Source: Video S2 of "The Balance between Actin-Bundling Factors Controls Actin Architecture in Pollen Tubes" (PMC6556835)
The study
The authors use Arabidopsis mutants to ask how different actin-bundling proteins, the fimbrin FIM5 and the LIM-domain proteins PLIM2a and PLIM2b, work together on the actin bundles in the shank of the pollen tube, the part behind the apical and subapical regions.

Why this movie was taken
It is one of four matching live recordings of the shank (wild type, fim5, fim5 plim2a plim2b, plim2a plim2b). This one shows a fim5 loss-of-function pollen tube. Actin filaments are labelled with Lifeact-EGFP, shown as white on black. Single panel, an enlarged part of the shank; the tube runs roughly top to bottom. The direction of the tip is not marked. Frames are 2 s apart, with a printed clock from 0 to 38 s. No scale bar is visible in the frames supplied.

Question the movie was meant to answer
How are actin filaments and bundles arranged in the shank of a fim5 pollen tube, and do their shape, position or bundling change over tens of seconds?

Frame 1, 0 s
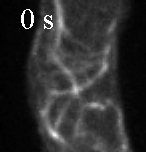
A pollen tube carries its vesicles and organelles on actin: myosins haul cargo along bundles in the shank, normally aligned mostly lengthwise, toward the tip along the cortex and back through the centre. Bundlers set that geometry. In other work, fimbrin cross-links filaments tightly through paired actin-binding domains, while LIM-domain proteins such as the PLIM2s also bundle actin and are thought to share the task. This tube lacks FIM5, so the actin seen here has been organised by whatever bundlers remain, and the recording asks whether that arrangement holds or shifts within tens of seconds.

At the start the shank still contains bundles, but they form a net rather than parallel cables. One thick bundle enters along one flank, then slants inward to a bright node mid-tube, where it meets a bundle from the opposite flank and another running almost straight across. Beyond the node, bundles curve along the cortex, and a short one arches across the tube like a hook. The node could be a true cross-linked junction or only overlapping bundles in projection. Lifeact reports filament density, so brighter stretches probably contain more filaments; the haze between them is probably unresolved fine filaments plus unbound probe. A single frame cannot show which bundles are stable.

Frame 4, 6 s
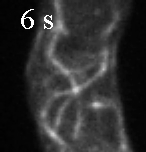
The net keeps its main junction while the bundles between attachment points bend and thinner strands rearrange, so this actin is anchored at some points and flexible elsewhere. The node holds its place with its three thick arms for all 6 s, which makes a real cross-link more likely than chance overlap, though it does not prove one. The faint strand that branched from the thick flank bundle across the tube sags toward the node over the first 4 s, probably carried by streaming, and by 6 s only a short stub remains.

Most other changes come together in the last 2 s. The thick flank bundle bows into a sharper bend, the lower lengthwise strand brightens and parts from the hook, and the hook's crossbar shortens to a bright spot. Changes at so many places at once suggest a shared cause: a pulse of myosin-driven streaming displacing the whole net, or a slight jump of the focal plane. Separate severing of each link is less likely.

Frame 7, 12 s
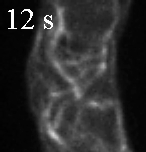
The net is loosening at its main junction: one arm thins while another stays thick, so bundles here gain and lose filaments separately. The arm to the opposite flank fades along most of its length from 8 s, leaving a bright spot at its flank-side bend, while finer strands become distinct in the space above it. Filaments probably splay from this bundle as cross-links let go; disassembly or tilting out of focus could also dim it, but bleaching alone should not spare its neighbours.

By 8 s the flank bundle's bend, the lower lengthwise strand and the hook's crossbar have all returned to roughly their 4 s form. The picture at 6 s was thus a brief excursion of the net or of focus, without lasting severing. The fading arm is different, because it does not recover. By 12 s the thick flank bundle's bright end projects slightly past the old node, and the crosswise arm keeps only a faint link there. This weakens the case for a firm cross-link; sliding or overlapping bundles fit better. Loss of FIM5 could explain such weak cohesion, but that needs the wild-type comparison.

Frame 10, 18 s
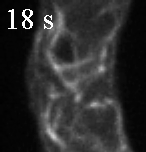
The actin net is reshaping around a compartment that excludes the probe, while a thin cross-strand strengthens into a bundle. At 12 and 14 s two small dim gaps lie beside the thick flank bundle with a fine strand between them; by 16 s one has darkened sharply, and by 18 s it is an oval clearly darker than the cytoplasmic haze. It is probably a vacuole or other large organelle moving in or rising into focus. The flank bundle bows outward around it, and a fine strand closes its inner side. This fits the idea that organelles push the bundles, though bundles could also be opening a space.

Below the oval, the cross-strand reaches the flank bundle by 14 s and is brighter by 18 s, with a bright spot where they meet. Filaments are probably zipping together, so the remaining bundlers may still work without FIM5. At the old node the bundle thins abruptly between 16 and 18 s, leaving an almost isolated spot, while the opposite arm now joins higher up. Severing, sliding or tilting out of focus could each explain this. The thick lower bundles keep their places, but the fine lengthwise strands between them are fading, and the flank bundle above the oval has begun to dim.

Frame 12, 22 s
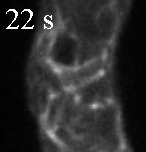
The actin net is wrapping more closely around the excluded compartment and regaining a bundle across the tube, while it loses its thickest lengthwise bundle. The dark oval widens and rounds, mostly by 20 s, while the cross-strand beneath it curves along its lower edge and the flank bundle stays bowed around its outer side. That supports a vacuole or other organelle pressing into flexible actin, although a rounded body rising into focus would look much the same. Just beyond the compartment the upper flank bundle drops to about half its 18 s contrast within 2 s and spreads into haze, so its filaments are probably splaying, leaving or tilting out of plane.

A continuous, straighter bundle again runs from the opposite flank's bright spot to a junction beside the old node. The spot itself has moved along the flank, away from the lengthwise segment above it, so this bundle follows a new path. Filaments of the old arm may have rebundled and slid, or a neighbouring bundle may have replaced it. The crosswise arm keeps only a weak link, faintest at 18 and 22 s. Without FIM5, bundles still form, but their connections keep changing within seconds.

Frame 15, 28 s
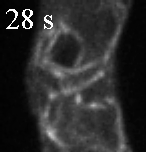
The actin net is closing into a cage around the excluded compartment while bundles below it line up across the tube. The compartment widens, chiefly toward the tube's centre, and strands along its upper and inner sides become distinct by 28 s, giving it straighter edges and corners. That suggests a soft body held by taut strands rather than a rigid round one. Its interior stays about half as bright as the surrounding haze, as if unbound probe is kept out too, so a vacuole or other organelle fits better than a mere gap between bundles. On its outer side, the gap between the cortical strand and the strand bordering the compartment lengthens, so filaments are probably splaying apart there. The thick lengthwise bundle that once continued beyond the compartment has almost gone.

The opposite arm extends past the old junction and by 26 s lines up with the old crosswise arm, reaching the curved bundle on the other flank and forming one bundle almost across the tube. The cross-strand above it approaches the opposite flank, where the lengthwise bundle sharpens. Filaments probably slid or zipped into these paths, so the remaining bundlers can join filaments, though here largely crosswise. The thick lower flank bundles hold their places, while the fine strands between them fade into haze.

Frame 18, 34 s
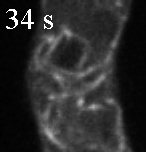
The actin net is joining up around the compartment but loosening in the cross-bundle below it, so bundling and unbundling continue side by side. The excluded space keeps its angular outline and stops widening markedly, as if its surrounding strands now balance any outward push. On its outer side, the two splayed strands stay apart but meet at a spot that brightens by 32 s, enclosing a narrow slit; filaments probably converge or cross there.

By 34 s the cross-strand runs continuously into the opposite flank bundle, probably by zipping or sliding. Nearer the first flank it dims, while a separate strand bends down toward the old junction. The opposite arm thins in its middle from 30 s, so the nearly complete cross-tube bundle did not last, though tilting out of focus could contribute. The compartment's upper corner, the arm's flank spot and the old node spot also begin to shift the same way along the tube, while the tube outline and the short bundles below barely move. Streaming is probably carrying the net past bundles that are anchored locally. Without FIM5, the remaining bundlers probably make joins that can loosen within seconds; only the wild-type recording can show whether that is unusual.

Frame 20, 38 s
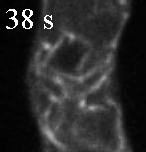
The actin net ends the recording still swapping connections while it slides along the tube. The crosswise bundle that was thinning is continuous again at 36 s, though faint, then parts in its middle by 38 s. Its opposite-flank half now points to the bright spot left from the old node, which has come to lie beside the end of the hook's crossbar; its other half meets the strand descending from above. Sliding and brief zipping explain this better than wholesale breakdown, though severing or a focus shift could also open the gap.

The cross-strand under the compartment recovers on its weaker side, forming one smooth arc from flank to flank. The compartment and the strands framing it continue to shift together toward the lower bundles, which stay nearly still, so streaming probably carries the cage as a unit. The outer meeting spot moves farther along the inner strand and the slit shortens, so that contact is not fixed. Below, a curved strand joins the lower flank bundle.

Over 38 s, this fim5 tube keeps bright bundles whose shapes and contacts change within seconds, but the thick lengthwise bundle it began with above the net has gone from view, and crosswise bundles have become more prominent. In other work, fim5 tubes had bundles that were thicker but disordered, with slower and misdirected streaming [PMC4287052]. The remaining bundlers probably hold filaments together without fully aligning them.

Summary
Actin bundles in the pollen tube shank serve as myosin tracks, and bundling proteins set their thickness and direction. In this fim5 tube, the remaining bundlers still gather filaments into thick bundles, but these form a net with many crosswise members. At 0 s three arms met at a mid-tube node. From 8 s the opposite-flank arm faded, and by 22 s a continuous bundle ran from that flank again, on a new path beside the old node. By 18 s the thick flank bundle had pulled away from the node, leaving a bright spot.

Small dim gaps beside that flank bundle gave way between 14 and 18 s to an oval, probe-excluding space. It had widened by 20 s and was angular by 28 s, framed by actin strands, while a cross-strand beneath it strengthened into an arc across the tube. Meanwhile the thick lengthwise bundle beyond it dimmed from about 14 s and was practically gone by 30 s, and fine lengthwise strands below faded. In the last 10 s the compartment and surrounding net slid together along the tube; the thick lower flank bundles hardly moved. Bending, sliding, zipping and splaying probably drove most changes; severing and focus shifts remain possible, and the brief change at 6 s reversed by 8 s.

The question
The movie answers this partly. The fim5 shank keeps thick bundles, but they curve, slant and cross the tube: about 40% of the bundle signal lies more than 45 degrees from the tube axis. Shape, position and contacts change over tens of seconds: the node comes apart between 8 and 18 s, a lengthwise bundle is lost between 14 and 30 s, and new crosswise bundles are clear at 28 s. In the matching recording that file order suggests is wild type, bundles also merge and shift, but practically none of the signal is crosswise. So reshaping within seconds is not peculiar to this tube; the failure to keep bundles lengthwise is what differs. This agrees with earlier fim5 work [PMC4287052]. One tube per genotype in one focal plane cannot prove the cause; bundle angles, thickness and turnover need measuring across many tubes.

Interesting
First, the probe-excluding space gains straight edges and corners as actin frames it (22 to 38 s). Its interior is about half as bright as the haze, which favours a soft vacuole or other organelle over an actin-free patch of cytoplasm. I am confident of the shape change but unsure of its identity; a tonoplast marker with Lifeact, imaged in depth, would decide.

Second, the thick lower flank bundles stay put while the net above rearranges and, from about 28 s, drifts past them. They may be anchored to the cortex, or simply lie where streaming is weaker. I am fairly sure of the contrast, not the cause; tracking organelles and bundles together, with and without myosin inhibition, would test this.

Third, a bright spot remains near the old node after its bundle withdraws (18 to 38 s), and later moves with the drifting net to lie beside the hook's crossbar. It could be a short, tightly bundled remnant, a junction, or a bundle seen end-on. I am unsure; fast imaging in depth with tagged PLIM2s would separate these.

